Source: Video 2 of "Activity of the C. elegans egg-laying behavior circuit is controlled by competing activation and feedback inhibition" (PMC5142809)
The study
The authors record calcium in each cell type of the egg-laying circuit in behaving adult hermaphrodite worms, and manipulate the circuit with mutations, optogenetics and drugs.

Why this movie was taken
It is part of the basic description of activity in the six cholinergic VC motor neurons, filmed during an egg-laying active state (defined as from one minute before the first egg-laying event to one minute after the last). VC4 and VC5 lie closest to the vulva. The worm carries GCaMP5 (calcium reporter) and mCherry (calcium-independent reference) in the VCs from a lin-11 enhancer, in a lite-1 lin-15 background with no circuit mutation (probably strain LX1960). It moves between a coverslip and an agar chunk. After a title card, false colour shows the GCaMP5/mCherry ratio: red high, blue low (colour bar at upper left). Contrast is enhanced to show the worm; laid eggs are hard to see. Anterior left, ventral bottom. Text labels mark vulval muscle (vm) twitches and egg laying. Recorded at 20 frames/s; playback speed and scale are not stated.

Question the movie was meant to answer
When and where does calcium change in the VC neurons during the active state, and do the cells move or change shape as the vulval muscles contract?

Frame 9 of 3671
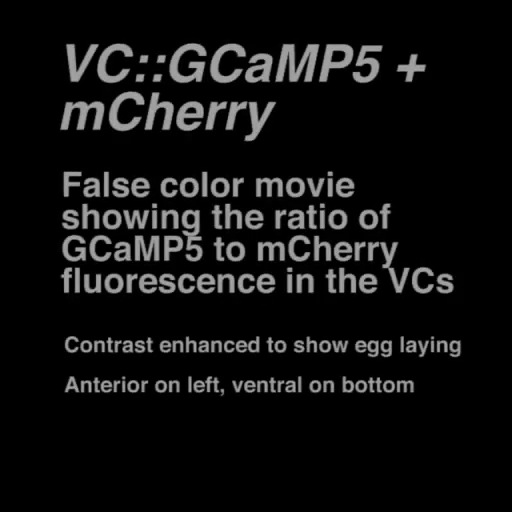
The egg-laying circuit of the adult hermaphrodite holds fertilised eggs in the uterus and releases them in bouts. From other work, the two HSN neurons release serotonin and neuropeptides that make the vulval muscles excitable, and the worm switches between roughly 20-minute quiet periods and active states of a few minutes. Six cholinergic VC neurons lie along the ventral cord. VC4 and VC5 flank the vulva and synapse mainly onto the vm2 muscles, whose contraction together with vm1 opens the vulva; weaker contractions appear as twitches that release no egg. Acetylcholine from the VCs can probably excite these muscles, but VC signalling has also been linked to inhibition of egg laying, so the timing of their activity matters.

GCaMP5 brightens when calcium enters the VCs, while mCherry in the same cells corrects for much of the movement and focus change, so a raised ratio should report activity. The lite-1 mutation blunts the worm's escape from the blue excitation light. The test is whether VC calcium rises with twitches, with egg release, or independently of both, and whether the contracting muscles displace or deform the cells.

Only the title card is showing, so the state of the neurons, muscles and eggs cannot yet be judged.

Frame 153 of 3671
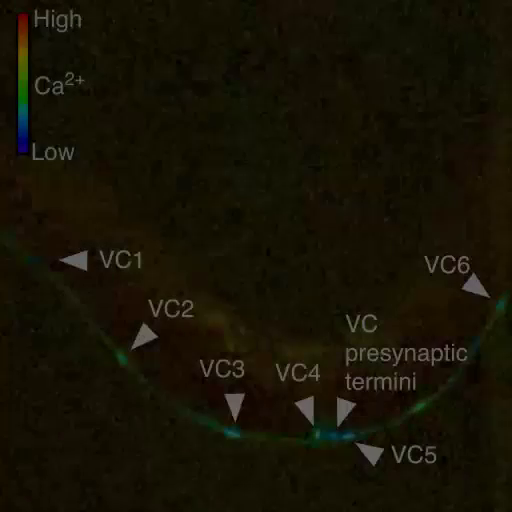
In this labelled opening view, the VC neurons nearest the vulva appear quiet. The ratio is low in VC3 and VC5 and in the presynaptic termini between VC4 and VC5, where these neurons contact the vm2 muscles. VC2, VC6, parts of the ventral cord process and the edge of VC4 give somewhat higher, intermediate values. These differences may reflect resting calcium or unequal reporter levels, and one frame cannot show a transient or tell us what stage of the bout it belongs to. The high-ratio haze in the body is probably autofluorescence, since the VCs lie in the cord.

The low calcium at the termini suggests little evoked acetylcholine release onto the muscles at this instant. No twitch or egg-laying label is present. The worm is bent dorsally, so the vulval region lies on the stretched, convex side. In other work vulval muscle activity is phased with locomotor bends, so posture may matter later. This gives a reference map of the cells, though the picture is still fading in.

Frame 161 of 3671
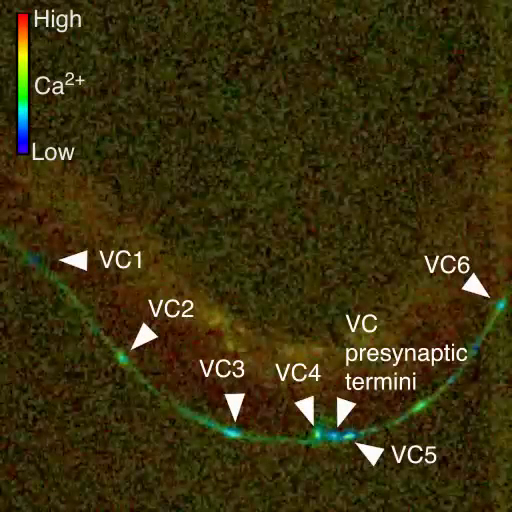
Nothing new can be said about VC physiology over this very short interval, because the labelled view has only finished fading in and the brighter picture is not calcium entry. The clearer view refines the map: VC3 and the core of VC5 have low-to-intermediate ratios, while VC1 and the presynaptic termini are lowest.

VC4 has an intermediate ratio beside these low termini, so a cell body's ratio need not match that of its release sites. Real differences in calcium are possible, but so are unequal reporter levels and dim edges. No twitch is labelled. Neither a steady state of the neurons nor relaxation of the vulval muscles can be inferred, since no time has visibly passed in the worm.

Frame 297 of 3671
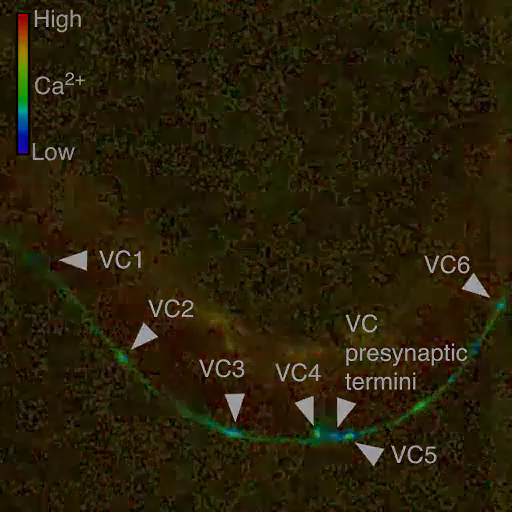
No new physiology can be read here, because this stretch is one labelled still image held on screen and then faded out. VC1 to VC6, the ventral cord process and even the background grain stay in the same pattern for more than 130 frames, whereas a living worm free to crawl would be expected to shift at least slightly. The final dimming affects the labels and colour bar along with the neurons, so it does not report falling calcium.

What remains is a single-moment map, with low ratios at the presynaptic termini beside a higher ratio in VC4. Whether calcium rises together in cell bodies and termini, and whether muscle contraction moves VC4 and VC5, is still untested.

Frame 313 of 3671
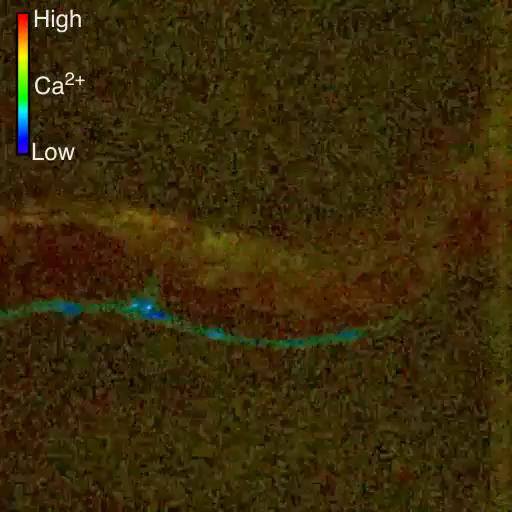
The VC neurons are at low calcium as the live recording begins, while the worm's body is moving. The fade through black separates the labelled still from this sequence, so the drop in ratio from that still is not a measured decline. VC4, VC5 and the termini between them, recognisable by the short process rising dorsally at the vulva, now all have low ratios. So do the probable VC3 ahead of them and, judging by its distance along the cord, the probable VC6 behind. VC4 is therefore not fixed at the intermediate ratio it had in the still, which makes unequal reporter levels a less complete explanation for that difference.

Since the picture returned, the cord has shifted tailward as a whole, which could be backward movement or stage re-centring. The vulval region sits near a slight ventral bend instead of the still's dorsal one. The VCs thus stay quiet during this movement, with no twitch labelled.

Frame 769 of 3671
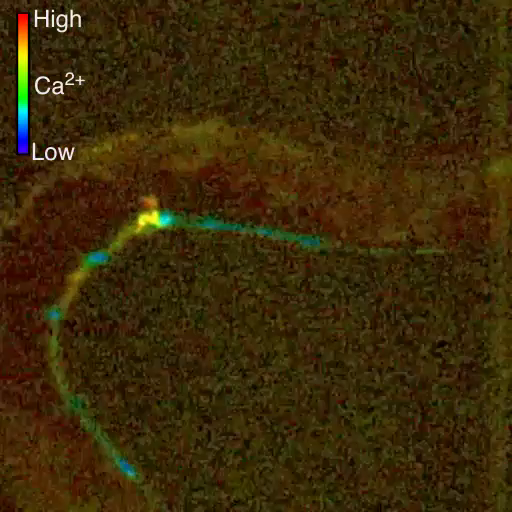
The egg-laying circuit has moved from quiet to active at the vulva, with a strong and abrupt calcium rise in VC4 and the adjoining processes that carry its contacts onto the vm2 muscles. VC4 and these termini stay low through several body bends, then climb from low to high within about 15-20 frames late in the interval. The dorsally directed process reaches the highest values, so calcium is entering where acetylcholine would be released.

The rise is uneven: VC5 joins at the same time but reaches only a middling peak and falls back first, while probable VC3 and VC6 remain low. The cord process ahead of VC4 is also raised around the low VC3 body, perhaps because VC4's axon carries the signal there, although dim processes give less certain ratios.

The surge begins as the vulva enters a dorsal bend and persists into the present ventral bend, while earlier bends of both kinds left VC4 quiet, so posture alone does not explain it. HSN input or an unlabelled contraction could be driving it. No twitch or egg-laying label has appeared, and VC4 and VC5 remain close together, so coupling to contraction is still unproven.

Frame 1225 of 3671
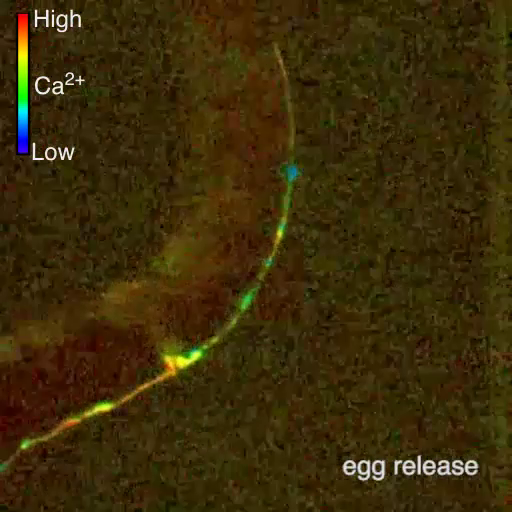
The circuit now reaches egg release, and VC activity spreads beyond VC4 in the same stretch. VC4, its vulval termini and the anterior cord process stay raised, then reach very high ratios at a labelled vm twitch. They fall partway afterwards, peak again at a second twitch, and make a smaller further climb at the egg-release label. VC3's cell body, low before, joins from the first twitch, the processes behind the vulva brighten at that twitch, and VC5 rises to intermediate or higher at each event, while probable VC6 stays low.

This now links strong VC calcium to vulval muscle contraction, but some elevation preceded the first labelled twitch and persisted between labels, so contraction is not its only correlate. VC acetylcholine could be exciting vm2, or contraction and passing eggs could be stretching the VC processes, perhaps on top of HSN drive; order alone cannot decide.

The cord becomes kinked inward at the vulva during both twitch labels. At the second, however, calcium peaks while the vulva is still leaving a dorsal bend, and the kink appears only later as ventral bending sets in. The kink is therefore not clear evidence of muscles pulling on VC4 and VC5. The release begins as the vulva enters a dorsal bend, where VC4 and VC5 look drawn out along the cord.

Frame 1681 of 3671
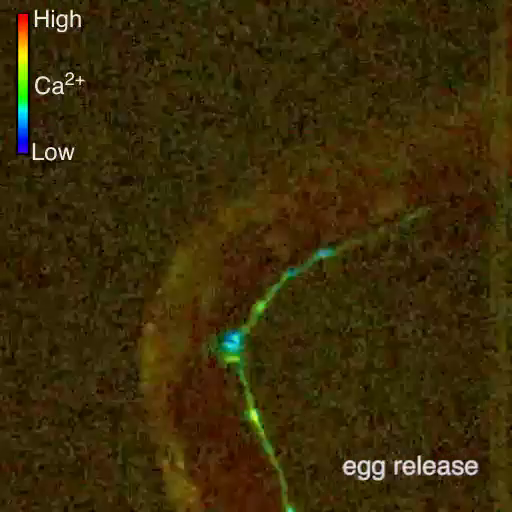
The vulva releases two more eggs in this stretch, and VC calcium is raised at the start of both, though the fresh rises are small. After the previous release the cluster (VC4/VC5 and their termini) fell to intermediate ratios, then surged to very high at a labelled vm twitch along with the anterior cord and VC3. It was still high when the next release began and rose only slightly further, then fell to low. At the third release VC4's side climbs again from this trough to fairly high and the termini to intermediate, while VC5 manages only a weak rise. The termini and VC5 have sunk back to low by the present moment, late in that label, with VC4's edge and the anterior cord holding intermediate values. Probable VC6 stays low.

Egg-release labels stay up far longer than the calcium rise, so the low calcium seen now belongs to the aftermath of the event and does not show expulsion without VC activity. A full-sized VC surge still does not seem necessary for each egg: acetylcholine from the VCs may help trigger or shape contraction on top of HSN-driven muscle excitability.

The twitch and the third release begin as the vulva moves into a ventral bend, the second release as it moves into a dorsal one, so release is not restricted to one posture. The inward kink deepens with ventral bending after calcium has peaked, which makes it a poor sign of muscle pull.

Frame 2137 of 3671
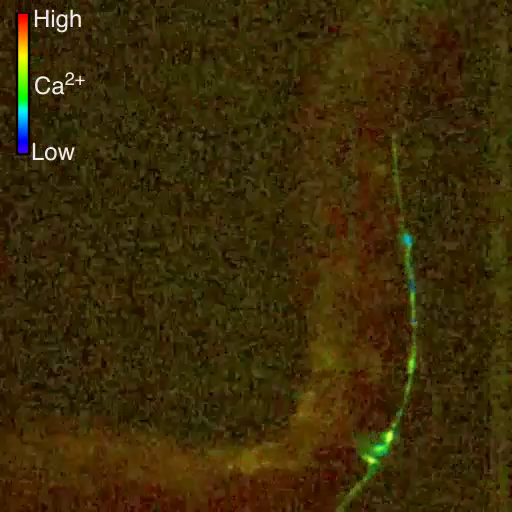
The egg-laying bout continues with the vulval VCs firing in repeated surges, each starting at or just before a labelled event. From the trough after the last release, VC4's side rises first, then the whole cluster with the anterior cord reaches very high ratios at a labelled vm twitch. Calcium decays slowly from there and is still high when another release begins, adding only a small rise in VC4, before the cluster falls to low. It then surges again from low to very high at a further release, and is now at intermediate values. Probable VC6 stays low throughout, although the processes and swelling behind the vulva brighten with the surges.

Release can therefore begin with a large fresh surge or on calcium already raised by a preceding twitch, so the size of the VC rise does not distinguish an expelled egg from a twitch. One possibility is that repeated contractions build on each other until an egg passes; another is that egg position and HSN drive set the outcome while VC calcium simply accompanies contraction.

Both large surges develop as the vulva passes into a ventral bend, while the release with little fresh rise starts on the way into a dorsal bend. Posture may thus influence how strongly each contraction and its VC surge develop, and it also accounts for much of the inward kink of the cord.

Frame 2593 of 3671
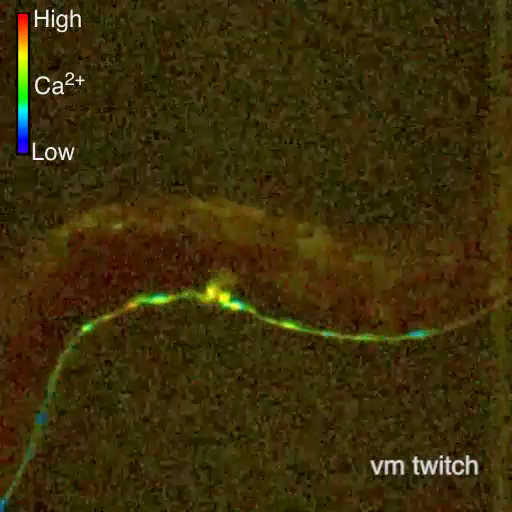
The vulval muscles now twitch four times with no release labelled, and the VC neurons are raised at every twitch, though by very different amounts. The first twitch adds a modest rise to calcium left from the last release. The second follows a deep trough and brings a large surge. The third comes while calcium is still decaying from the second and adds almost nothing. The fourth, after another trough, brings a large surge again. Surges therefore do not always subside before the next contraction. Strong VC activity does not require an egg to pass, which makes egg passage an unlikely sole trigger.

The twitches with clear rises start as the vulva goes from a dorsal or straight posture into a ventral bend, while the third starts on the way into a dorsal bend. Posture does not fully set the signal, because the cluster is low during one ventral bend without a twitch. At the strongest surges, including now, the termini reach high ratios.

Contraction feeding back onto the VCs fits well, but VC acetylcholine driving the twitches, or shared HSN drive, would give the same pairing. Probable VC6 and the far anterior cord bodies stay low, so the cell bodies that respond are those near the vulva.

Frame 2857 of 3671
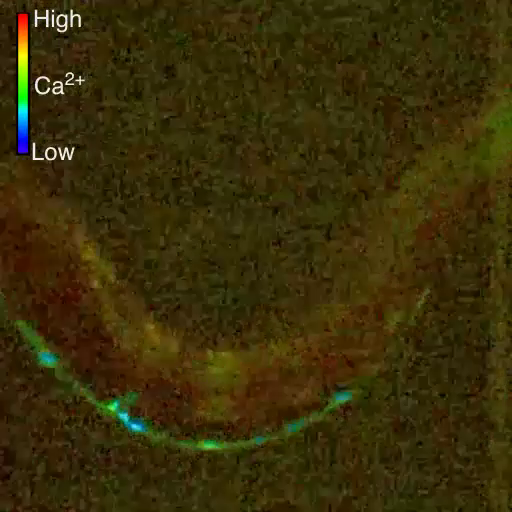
The vulval VC neurons wind down after the twitch, with no further twitch or release labelled. VC4/VC5 and their termini are still high as the worm bends ventrally while the twitch label lasts. They then fall unevenly: the tailward side, probably VC5, drops first, the VC4 side and termini hold intermediate or higher values through several bends, and most of the cluster is now low. VC3 and the anterior cord also fall, VC6 stays low, and a cord swelling behind the vulva remains intermediate. The worm briefly backs up and then resumes forward movement during this decline, without any new surge.

This tail could reflect slow calcium clearance, lingering HSN drive or unlabelled weak contractions; GCaMP5's decay probably adds only a little. It shows that raised VC calcium can persist without a labelled contraction.

The cord's inward kink has relaxed into a smooth dorsal curve with the cluster lying extended along it. That fits relaxed vulval muscles no longer pulling on the VCs, although dorsal bending also stretches this side of the body.

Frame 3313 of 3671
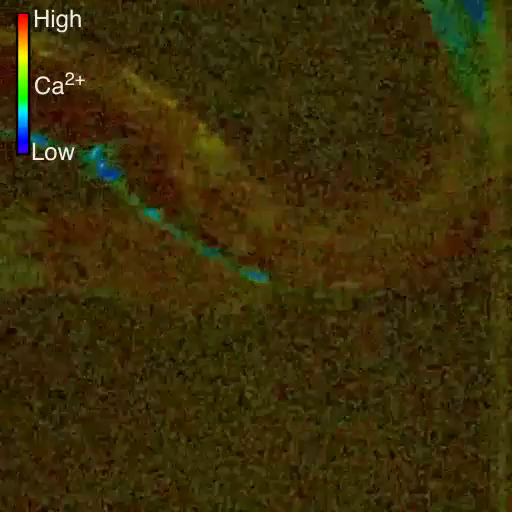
The vulval VC neurons complete their return to low calcium while the worm backs up, and with no twitch or release labelled the bout is probably ending. VC4's side and its termini are still partly raised at the first ventral bend, and the anterior cord is a little higher. From then on the body bends mostly travel headward, a sign of backward movement, with brief pauses. The termini fall by the next dorsal bend, and the whole cluster then stays low through a long ventral bend and a further dorsal one. The cord swelling behind the vulva declines last, while VC6 remains low.

Locomotion is therefore not enough to activate the VCs: the cluster stays low through that prolonged ventral bend, even with the cord sharply angled at the vulva. That angle, without a twitch label, confirms that bending alone can produce the inward kinks seen during earlier contractions.

Fading HSN drive or an emptier uterus could explain the decline. In other work, accumulated eggs and the stretch they cause promote activity in this circuit [PMC12633729]. uv1 cells have also been reported to inhibit egg laying, but neither HSN nor uv1 is reported here.

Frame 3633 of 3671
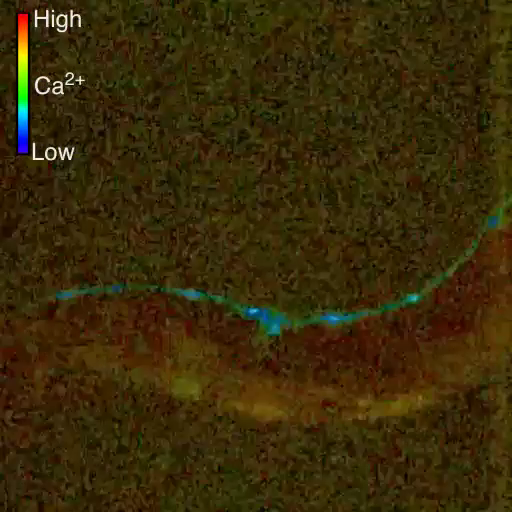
The vulval VC neurons stay at low calcium as the active state runs out, even while the worm makes a deep ventral turn. VC4/VC5 and their termini pass through the tightest part of that turn with the body folded almost back on itself, then emerge on its headward side, so the worm is probably moving forward and reorienting. They remain low there and through later, gentler ventral bends, with no twitch or release labelled at the moments seen. VC3, the anterior cord bodies and VC6 are low too.

This is the movie's strongest evidence that bending the VCs does not by itself raise their calcium. It leaves vulval muscle contraction as a more specific possible mechanical trigger, perhaps effective only when HSN has made the circuit excitable. VC output driving twitches is still possible, since correlation cannot give direction. The cluster keeps its dorsal process and compact arrangement, so any deformation during contraction was reversible.

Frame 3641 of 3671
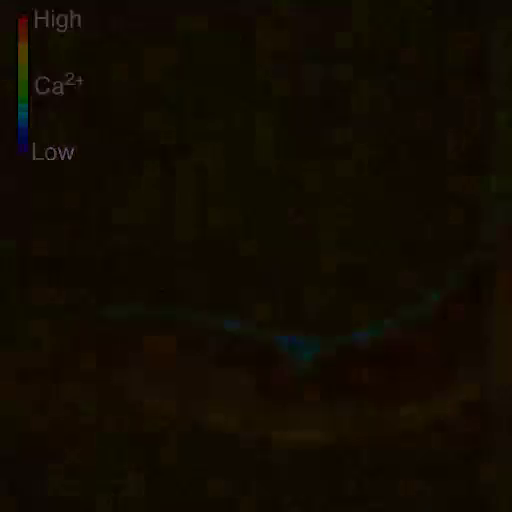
The vulval VC neurons end the recording at low calcium, with no new surge and no twitch or release labelled. VC4/VC5 and their termini keep their low ratio at a ventral bend, and the cord moves slightly as a whole, which could be continued crawling or stage re-centring. The neurons and colour bar dim together in the closing fade, so the dimming is not a further calcium fall, and finer differences between cells can no longer be trusted.

Across the movie, VC activity was therefore transient, strongest in the VC cells and termini at the vulva and in the anterior cord. Calcium was raised at the start of every labelled event, eight twitches and five egg releases, usually with a fresh rise and in a few cases with only a small one on top of calcium still high from before. Twitches and releases could not be told apart by VC calcium, and many bends without a label, including a deep turn, raised none. The inward kinks could come from contraction, but bending produced similar shapes. Whether VC acetylcholine drives contraction, contraction excites the VCs, or HSN drives both needs manipulation, such as silencing the VCs or activating the muscles directly.

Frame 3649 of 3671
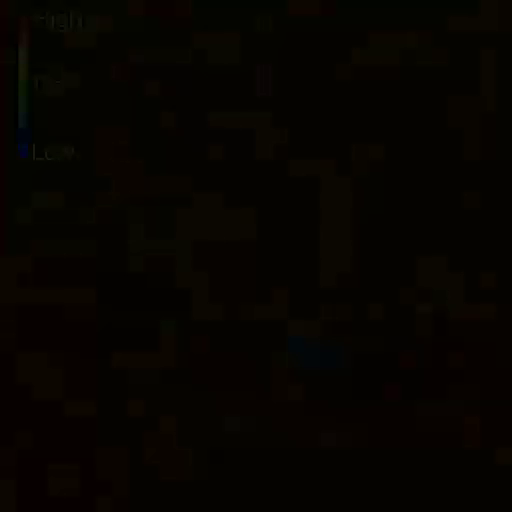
The VC neurons show no new physiology here, because the closing fade has removed nearly all the signal. Only a faint low-ratio trace remains where the VC4/VC5 cluster and its termini lay. The cord and the other VC bodies vanish together with the colour bar and its lettering, so their loss is not falling calcium or cells leaving the field. The scattered high-ratio patches are compression residue in a nearly black picture and not activity.

The last readable state is therefore the one already described: the vulval VCs at low calcium, with no twitch or release labelled. That fits the end of an active state, but the recording stops too soon to show whether the circuit stays quiet afterwards. The conclusion about timing stands: VC calcium was raised at the start of both twitches and egg releases, and the direction of cause between VCs and vulval muscles remains open.

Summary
Within the egg-laying circuit, the VCs synapse onto the vm2 vulval muscles; from other work, HSN makes these muscles excitable and also activates the VCs [PMC6363226]. Playback speed is unstated, so times are frame numbers. Live recording begins near frame 309, with VC4, VC5 and their vulval termini at low calcium while the worm moves. At about 690 they rise abruptly, some 200 frames before the first label. Eight vm twitches (labels starting at 890, 1100, 1366, 1772, 2164, 2332, 2430 and 2584) and five egg releases (1198, 1443, 1611, 1863, 2031) follow. VC calcium is raised at the start of all thirteen, with large surges from a trough at some and small additions to already high calcium at others. VC3 joins from the first twitch. After the last twitch the cluster declines, VC5's side first, and reaches low values as the worm backs up (about 2920–3270). It then stays low through a deep ventral turn (about 3340–3400) and until the closing fade. VC6's cell body stays low wherever readable. Probably, HSN sets the excitable state while VC and muscle activity interact within it.

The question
Partly answered. When and where are fairly clear: calcium rises transiently in VC4, the vulval termini and anterior cord, more weakly in VC5, from the first twitch in VC3, and in processes behind the vulva, but little in VC6's body. Rises begin at or shortly before the labels and accompany twitches and releases alike. The smallest belong to two releases (1443, 1863) and one twitch (2430), all on calcium still raised from before. The release at 1611 brings a modest rise that has ended in the termini by 1681, while its label is still up. The first surge (690) and the decay after 2633 carry no label, so some elevation occurs without a marked contraction. Deformation is uncertain. The cord is drawn inward at the vulva around many twitches, but this kink often follows the calcium peak as the body bends ventrally (1100–1142), and similar angles occur without twitches (3088–3200). The movie cannot show whether VCs drive contraction or respond to it.

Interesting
First, VC4's side of the cluster usually reaches higher ratios and outlasts VC5's (690–840, 1611–1751, 2640–2740), and sometimes rises earlier (1700–1765). The two cells might receive unequal drive or play different roles. Confidence is moderate to low, since they overlap and reporter levels may differ. Single-cell labelling with high-speed ratio imaging, then silencing each cell alone, would test this.

Second, the phase of locomotion matters. Nine of the thirteen labels start as the vulva goes from a dorsal or straight posture into a ventral bend, including nearly all the large surges. The other four start on the way into a dorsal bend (1198, 1443, 1863, 2430), with smaller rises, and three of them are releases. Body-wall input might gate the vulval muscles and VCs together, or the high calcium already present may limit further rise. Confidence is moderate for the pattern and low for the cause, with only thirteen events in one worm. Recording VC and muscle calcium together against bend phase in many worms would test it.

Third, a prolonged ventral bend (3088–3200) and a deep ventral turn (about 3340–3400) leave the vulval VCs quiet. They may sense vulval contraction specifically, as later work describing them as mechanically activated suggests (cited in PMC12633729), or bending may matter only when HSN is active. Confidence is high for the quiet, low for the cause. Activating vulval muscles optogenetically, with VC synaptic output blocked and with or without HSN, would test this.

